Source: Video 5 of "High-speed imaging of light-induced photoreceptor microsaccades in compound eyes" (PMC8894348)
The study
The authors built a goniometric high-speed microscope to image the deep pseudopupil, a magnified virtual image of light-sensing photoreceptor tips (rhabdomeres) from neighbouring ommatidia, in living, head-fixed insects. They use it to compare eye types.

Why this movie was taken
It compares wild-type Drosophila (separate, open rhabdomeres) with spam null mutants (fused rhabdomeres), five flies each. The first part is labelled "Microsaccade movement directions", wild-type left, spam right. Microsaccade is the authors' word for a photoreceptor movement evoked by light. Images are greyscale, without fluorescent markers: 850 nm infrared light, invisible to the fly, passes through the head from behind, and the pseudopupil is the bright pattern within the eye. In the experiment, a 200 ms ultraviolet flash was given at each eye location while the camera recorded at 100 frames per second; the fly was then rotated in 10° steps, about 200 locations in all. A later animated section compares mean direction maps, including one labelled "Angular difference". Playback speed, scale and the meaning of colours in the animation are not stated.

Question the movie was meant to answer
Does the pseudopupil move during a light flash in each genotype, in which direction at different eye locations, and how do the genotypes compare?

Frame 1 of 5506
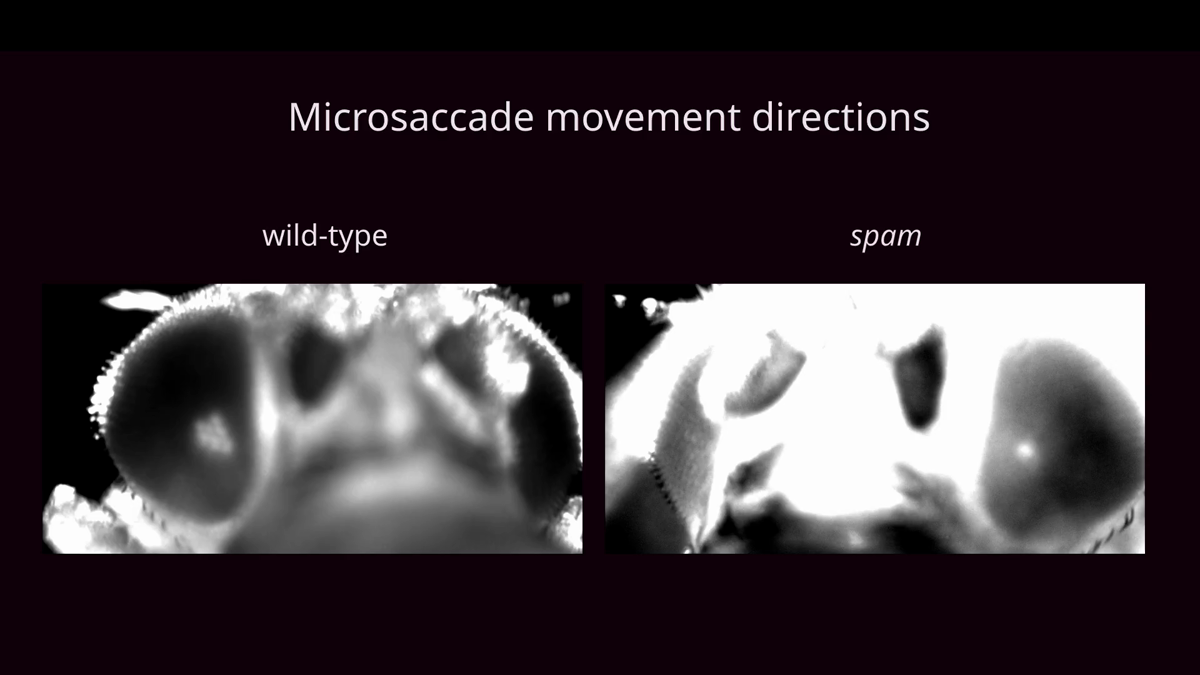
Each fly eye is an array of ommatidia, and each ommatidium holds eight photoreceptors whose rhabdomeres, rods of packed rhodopsin-bearing microvilli, guide light. In wild-type *Drosophila*, secreted Spam (Eyes shut) protein fills the space between rhabdomeres and holds them apart, so R1–R6 and the stacked R7/R8 sample separate points in space. Without Spam, the rhabdomeres stay joined as one fused rhabdom. Other work shows that light activates phospholipase C, which cleaves PIP2 from the microvillar membrane; the photoreceptors then contract, probably because the membrane area shrinks, and the rhabdomere tips shift sideways. The experiment asks whether fused rhabdomeres still make this movement, and whether its direction varies across the eye as in wild type.

The two architectures already differ here. Infrared guided out through the rhabdomeres gives the wild-type eye a broad, lobed pseudopupil, as expected when several separate tips from neighbouring ommatidia superimpose, whereas the *spam* eye shows one small, compact spot, fitting a fused rhabdom. The pseudopupils lie in opposite eyes of the two heads, so directions cannot be compared directly without allowing for mirror symmetry. The photoreceptors are probably at rest, since they cannot see 850 nm light, but one frame shows neither movement nor flash timing.

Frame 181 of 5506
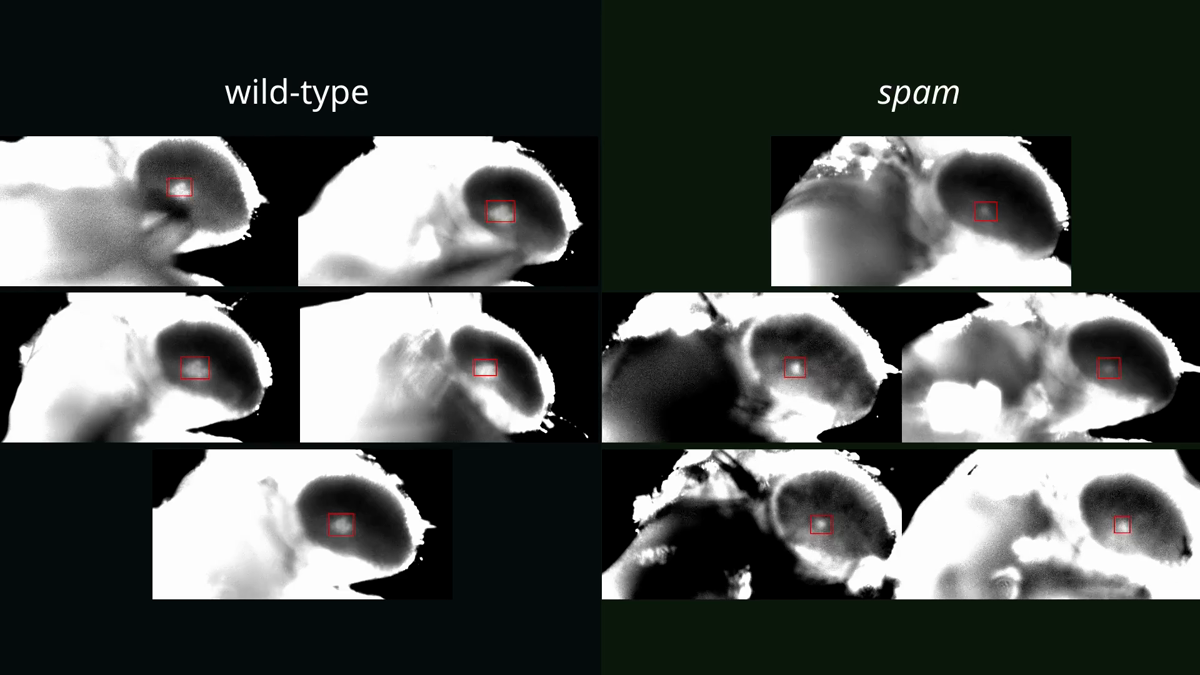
The rhabdom difference holds across animals: the five wild-type eyes mostly give a broad pseudopupil, while the five *spam* eyes give a smaller, compact spot. This supports fusion as a consistent effect of losing Spam. Brightness varies among the *spam* flies, probably from differences in infrared transmission through each head rather than in rhabdom structure.

The pseudopupil arises from whichever ommatidia point at the camera, so its similar place in these similarly posed eyes suggests that corresponding patches of retina are being sampled. All ten views show an eye on the same side, which removes the mirror-symmetry problem of the opening pair. Boxes around each pseudopupil probably mark the region tracked for motion.

No photoreceptor contraction can be read yet. The opening pseudopupils held still, and the later change is a cut to other recordings. If fused rhabdomeres contract, they would probably shift together, so the *spam* spot should move as a unit.

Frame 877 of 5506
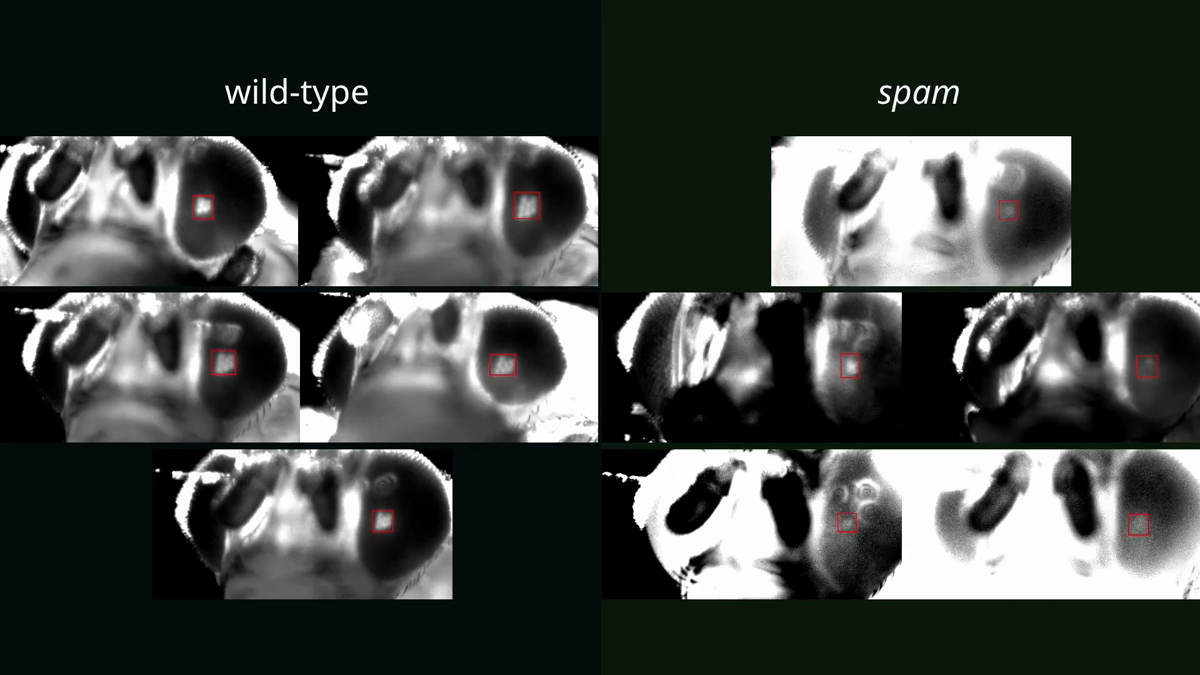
Wild-type and *spam* photoreceptors are now moving to light in the live recordings. Within each fixed view, all five wild-type pseudopupils shift together with a similar heading, while the head outline and the eye around them stay still. Head motion therefore cannot explain it. The shift is mostly complete by the first quarter of each view and then holds, fitting a contraction sustained while light is on, although the flash itself is not marked. In other work, only ommatidia facing the flash move, which excludes an eye muscle pulling the whole retina (PMC8944591).

*spam* pseudopupils also shift as one compact unit, but by only about a third as much: roughly 1 against 3 pixels. Fusion thus spares the response but probably reduces the movement of the rhabdomere tips.

The scan samples both eyes from ventral and lateral ommatidia, with no antennae in view, to the near-frontal face. Lateroventral wild-type pseudopupils move up and away from the midline, mirrored between eyes; toward the front they move almost straight up and farthest, about 4–5 pixels. Because the pseudopupil is a magnified but upright image (PMC8944591), the rhabdomere tips move the same way. Frontal *spam* eyes mostly move up too, leaning slightly toward the midline.

Frontal wild-type pseudopupils resolve into clusters of spots, showing separate rhabdomeres. Jumps between views are head rotations and eye switches.

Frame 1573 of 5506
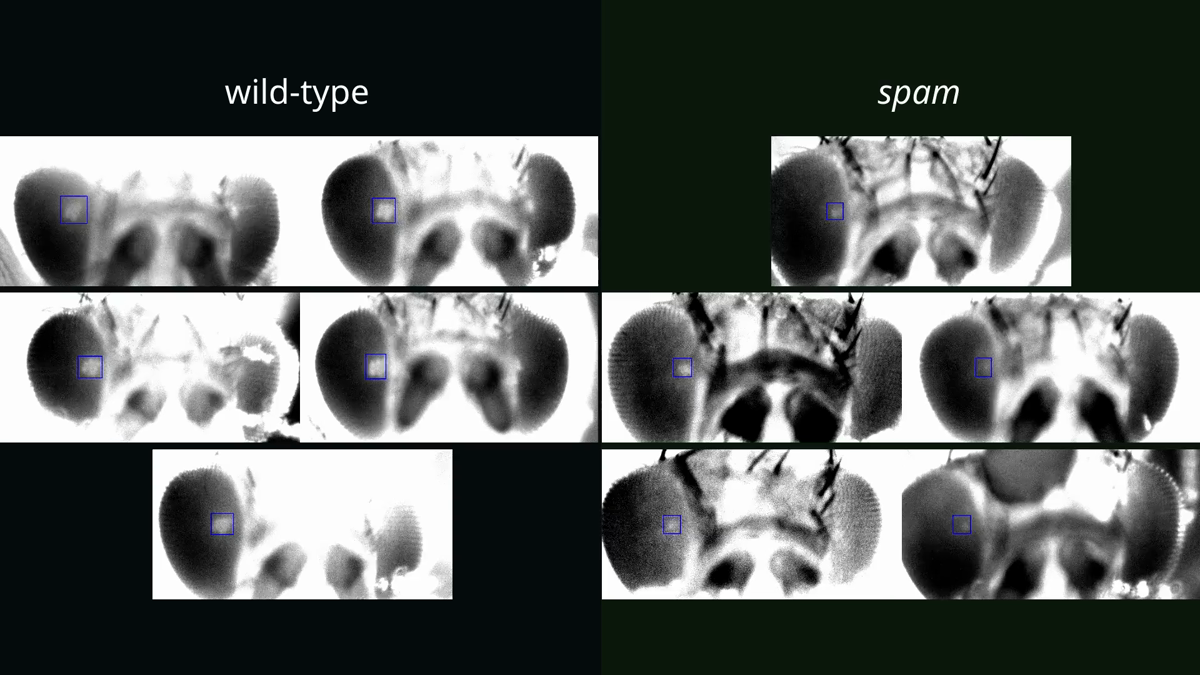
Photoreceptors keep moving at every step as the scan climbs to more dorsal ommatidia, and their direction now turns. Frontal mid-height wild-type pseudopupils move straight up, agreeing within a few degrees between flies. Once the heads pitch until the antennae sit low and the bristled top of the head appears, they move up and about 20–50° toward the midline, mirrored between eyes. Their shift falls from about 3–4 pixels to 1–2. The gradual turn gives no sign of an up-down reversal, although rhabdomere patterns mirror across the equator in other work.

Fused *spam* rhabdoms respond too, by about 1 pixel, and lean farther toward the midline, up to about 90° by the last steps, with more scatter between flies. At several matched steps more of the dorsal head shows in *spam* than in wild-type flies, so part of this earlier turn could come from head pitch.

*spam* spots brighten laterally and fade frontally, which supports the infrared path as a cause of dimming. In the more dorsal near-frontal views, where both eyes look forward, a few boxes lie on the opposite eye from the one their marking denotes, so those measurements are less secure.

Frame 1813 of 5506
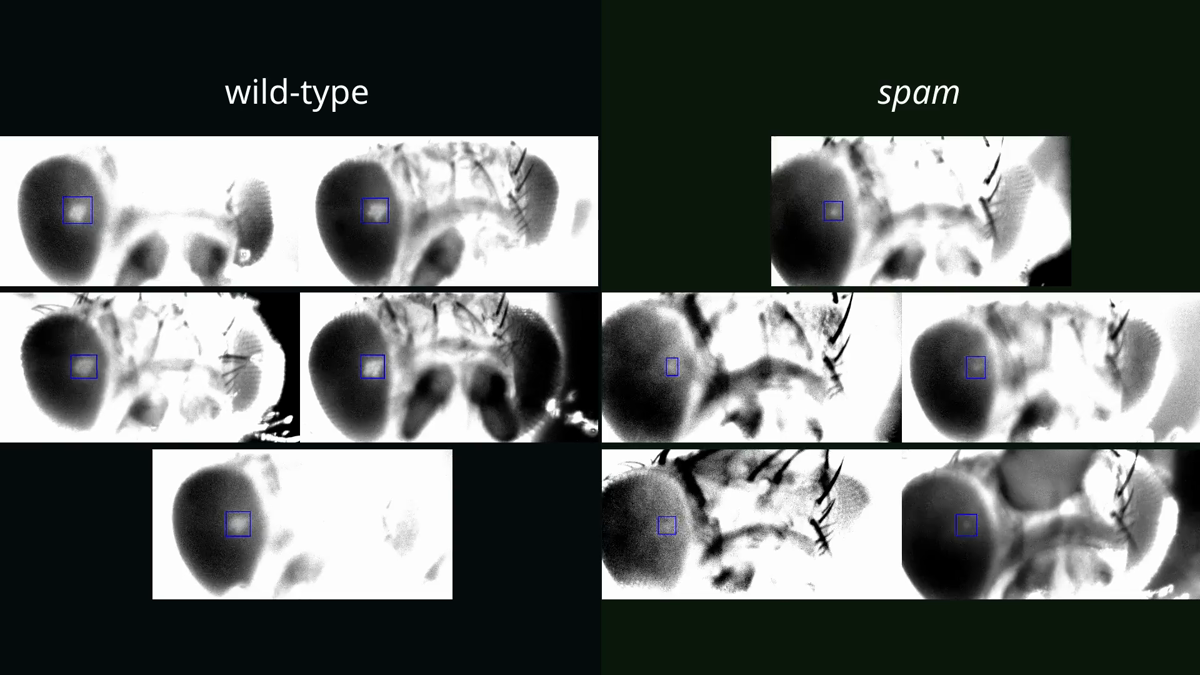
Wild-type photoreceptors here move more toward the midline than upward, roughly 50–60° from vertical and by about 2 pixels, as the heads make another horizontal sweep at a nearly constant dorsal pitch. The two eyes mirror each other. *spam* pseudopupils shift by about half as much and point more directly at the midline on average, but scatter much more between flies. Their smaller movement and fainter spot probably make direction harder to track.

The larger changes in pseudopupil position are changes in which ommatidia face the camera: it lies well within the eye in oblique views and near the medial rim when the head is frontal.

In three near-frontal wild-type views, the box carries the left-eye marking but sits on the medial rim of the right eye, while a bright pseudopupil shows in the left. Binocular overlap, where frontal ommatidia of both eyes look the same way, probably lets both eyes show a pseudopupil there. Movement inside these misplaced boxes is small and inconsistent, whereas correctly placed boxes show medial movement. Frontal dorsal directions therefore carry extra uncertainty.

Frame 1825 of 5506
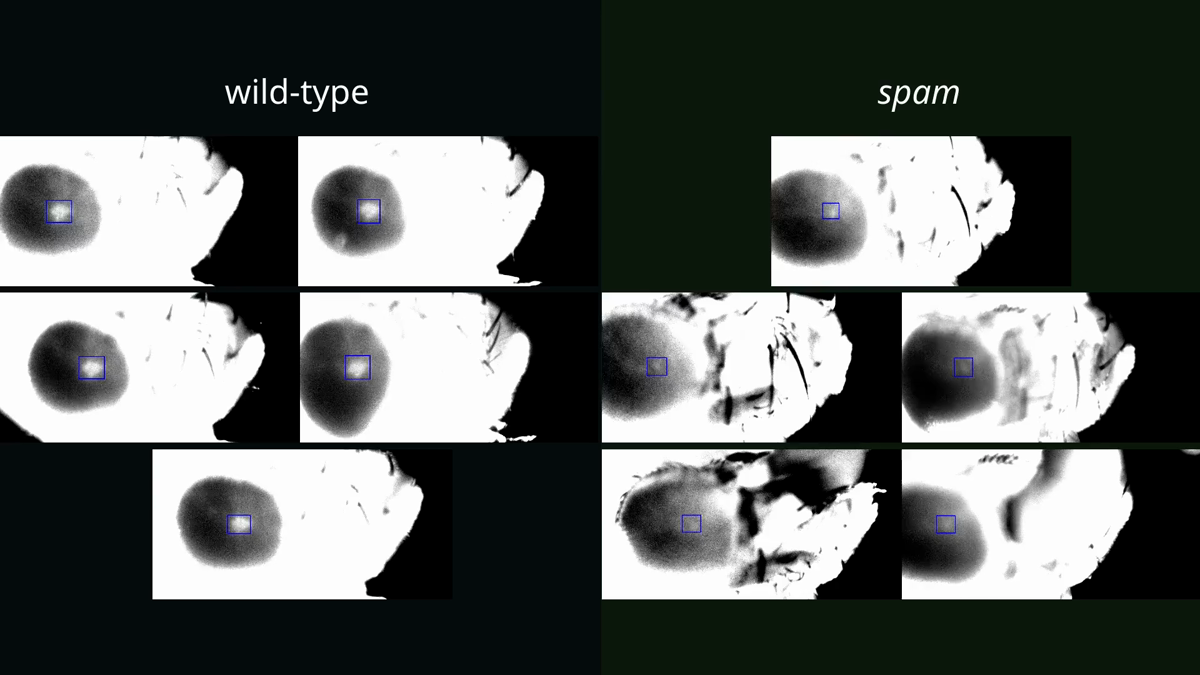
The scan has jumped to a much more dorsal part of the retina. The antennae and opposite eye are gone from view, bristled head cuticle fills the space beside the eye, and most eye outlines look shorter from top to bottom, as expected if the camera now looks down on the head. Ommatidia there are probably well within the dorsal half, where wild-type rhabdomere patterns are mirrored relative to the ventral half. All ten flies change together, so this jump is a new viewing angle, not a retinal response.

Wild-type pseudopupils remain broad and bright, so separate rhabdomeres still guide infrared well from this angle. Most *spam* spots are faint, some barely above the surrounding eye. Their heads transmit light unevenly, so the infrared path is a likely cause, though a smaller guiding area in fused rhabdoms could contribute. These are the opening moments of a view, the state from which earlier views began their shift, so they show where the pseudopupil starts and not yet its light-evoked movement.

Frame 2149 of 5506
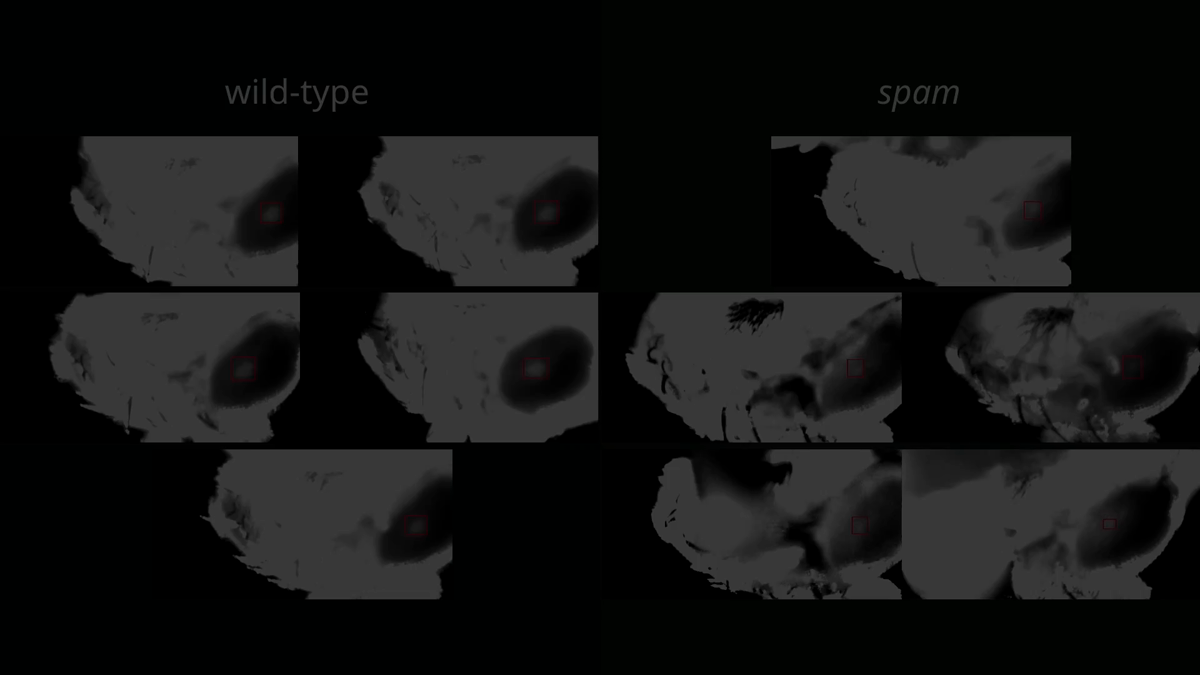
Dorsal wild-type photoreceptors move toward the midline during each view: their pseudopupils shift about 1.4 pixels almost sideways, with no upward component left, in a direction shared by most flies. This completes a gradual turn from up-and-outward ventrally, through straight up at the front, to medial on top. The opposite eye, sampled once midway, moves the opposite way on the image, as mirror symmetry predicts. It returns in all ten flies at the end, during the fade.

Fused *spam* rhabdoms move about 0.6 pixels, again mostly medially, but several views scatter widely between flies. Their pseudopupils are small and faint or not visible to me, so some of this scatter is probably tracking error. Some stay weak even where nearby head cuticle transmits infrared strongly, which somewhat weakens the idea that light path alone explains the dimness: a smaller light-guiding area probably contributes.

Box marking follows the eye here, though that does not remove the misplaced boxes in the near-frontal views. The labels fade along with the heads, so the final dimming is a video transition. Live recordings thus show light-evoked movement in both genotypes, smaller in *spam*, with direction set by eye region.

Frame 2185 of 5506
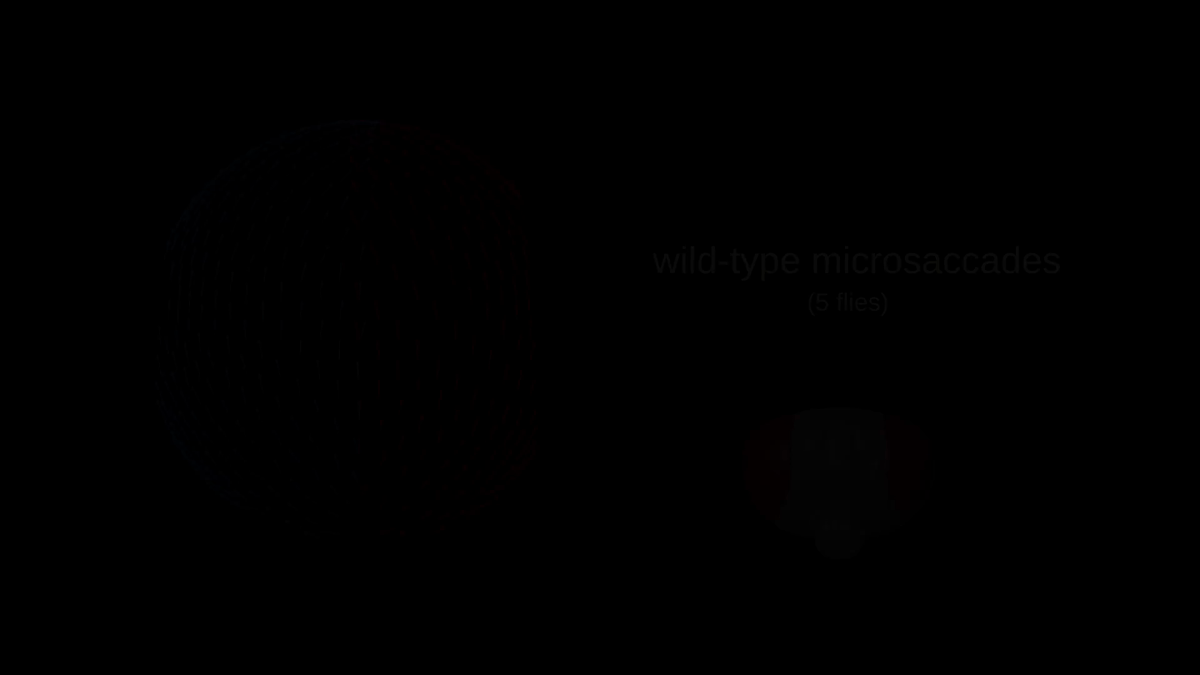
Wild-type photoreceptor movements from five flies are now pooled: the mean map fading in for "wild-type microsaccades (5 flies)" gives each part of both eyes one direction. It summarises shifts already visible in the live views, so it adds spatial order rather than first proof of movement.

Neighbouring ommatidia have similarly oriented arrows, and orientation changes smoothly over the eye surface: near the front most run close to vertical, matching the straight-up shifts seen live there, and toward the sides they follow the curve of the eye. Random jitter would not give such order. More likely, each photoreceptor's pull is set by how its ommatidium is built and anchored, which varies gradually across the retina. The two halves look roughly mirror-symmetric and probably represent the two eyes.

The arrowheads are too faint to tell up from down. Direction also needs care, because the ommatidial lens inverts: a rhabdomere's field of view shifts opposite to its tip, although the pseudopupil image itself moves with the tip (PMC8944591). *spam* is not yet mapped.

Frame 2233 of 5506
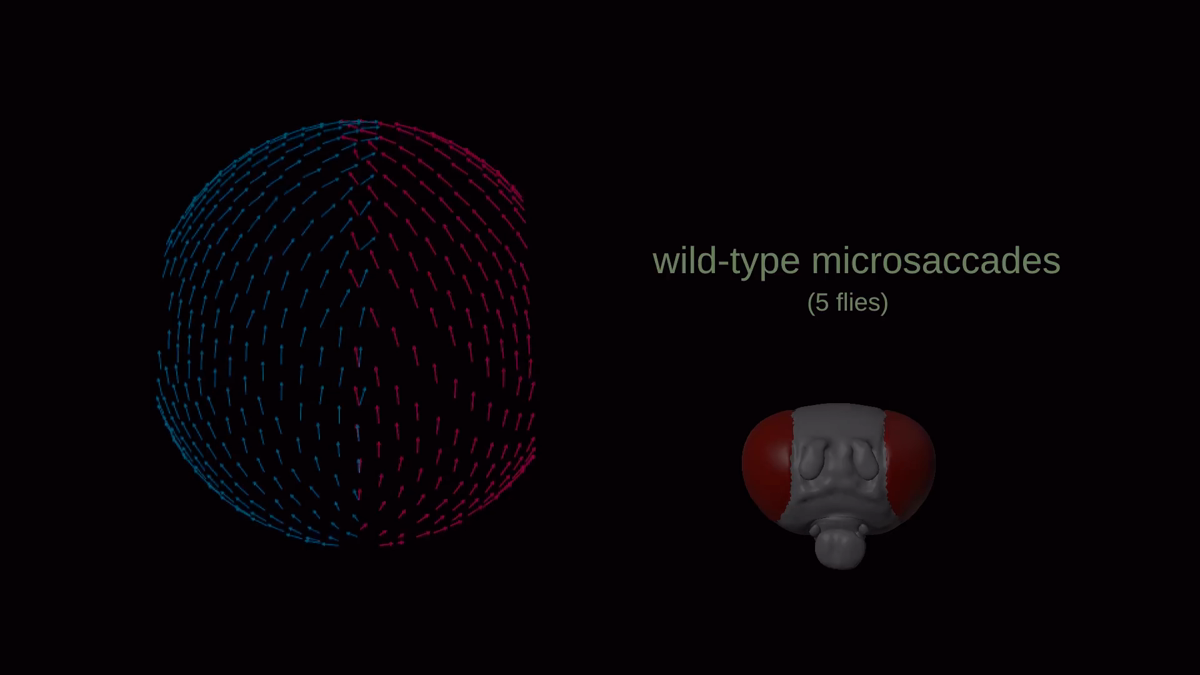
Wild-type photoreceptors shift dorsally across nearly the whole mapped retina during the flash, if the arrows are drawn in the model head's frontal pose. With the map brighter, its arrowheads are now legible. Ventral ommatidia move dorsally and outward, those near mid-height almost straight up, and dorsal ones upward and toward the midline.

Part of this fanning is the sphere's curvature, but in the dorsal frontal zone the two eyes' arrows cross into V shapes, so a real medial component is likely. That crossing supports mirror symmetry between the eyes and fits binocular overlap, where both retinas sample the same directions.

I suggested earlier that dorsal and ventral samples might move differently. Here the direction turns gradually, with no vertical reversal at mid-height, so a simple up-down flip at the equator looks unlikely. Local anchoring probably steers the contraction. The arrows show direction, not size or timing, and *spam* is still unmapped.

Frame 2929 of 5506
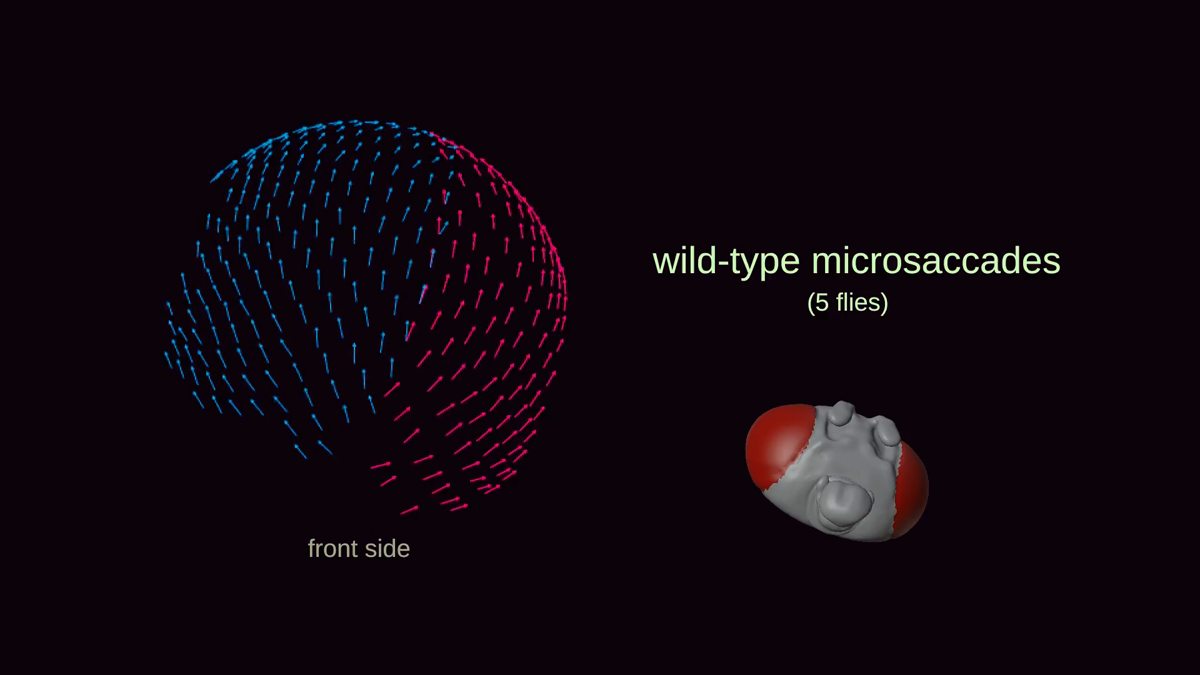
Wild-type photoreceptors follow a curved, mirror-symmetric pattern of pull around the head, which becomes readable as the static mean map turns with the model; the turning is not a new response. From beneath the head, the two eyes' arrows diverge from the midline and rise outward. They run mostly upward over the mid-height front and side, then converge on the midline over the dorsal head. The "left" label, matching one half's colour, confirms that the halves are separate eyes.

My description of a dorsal shift nearly everywhere was too simple: in the most dorsal ommatidia the movement is largely medial, so the convergence is not just the sphere's curvature. Contraction supplies the force; its direction is probably set by gradual changes in ommatidial anchoring, mirrored between eyes. In other work, such maps have been compared with optic flow during locomotion, but that match is not tested here. Missing lateral areas probably went unsampled rather than unresponsive, and *spam* is still unmapped.

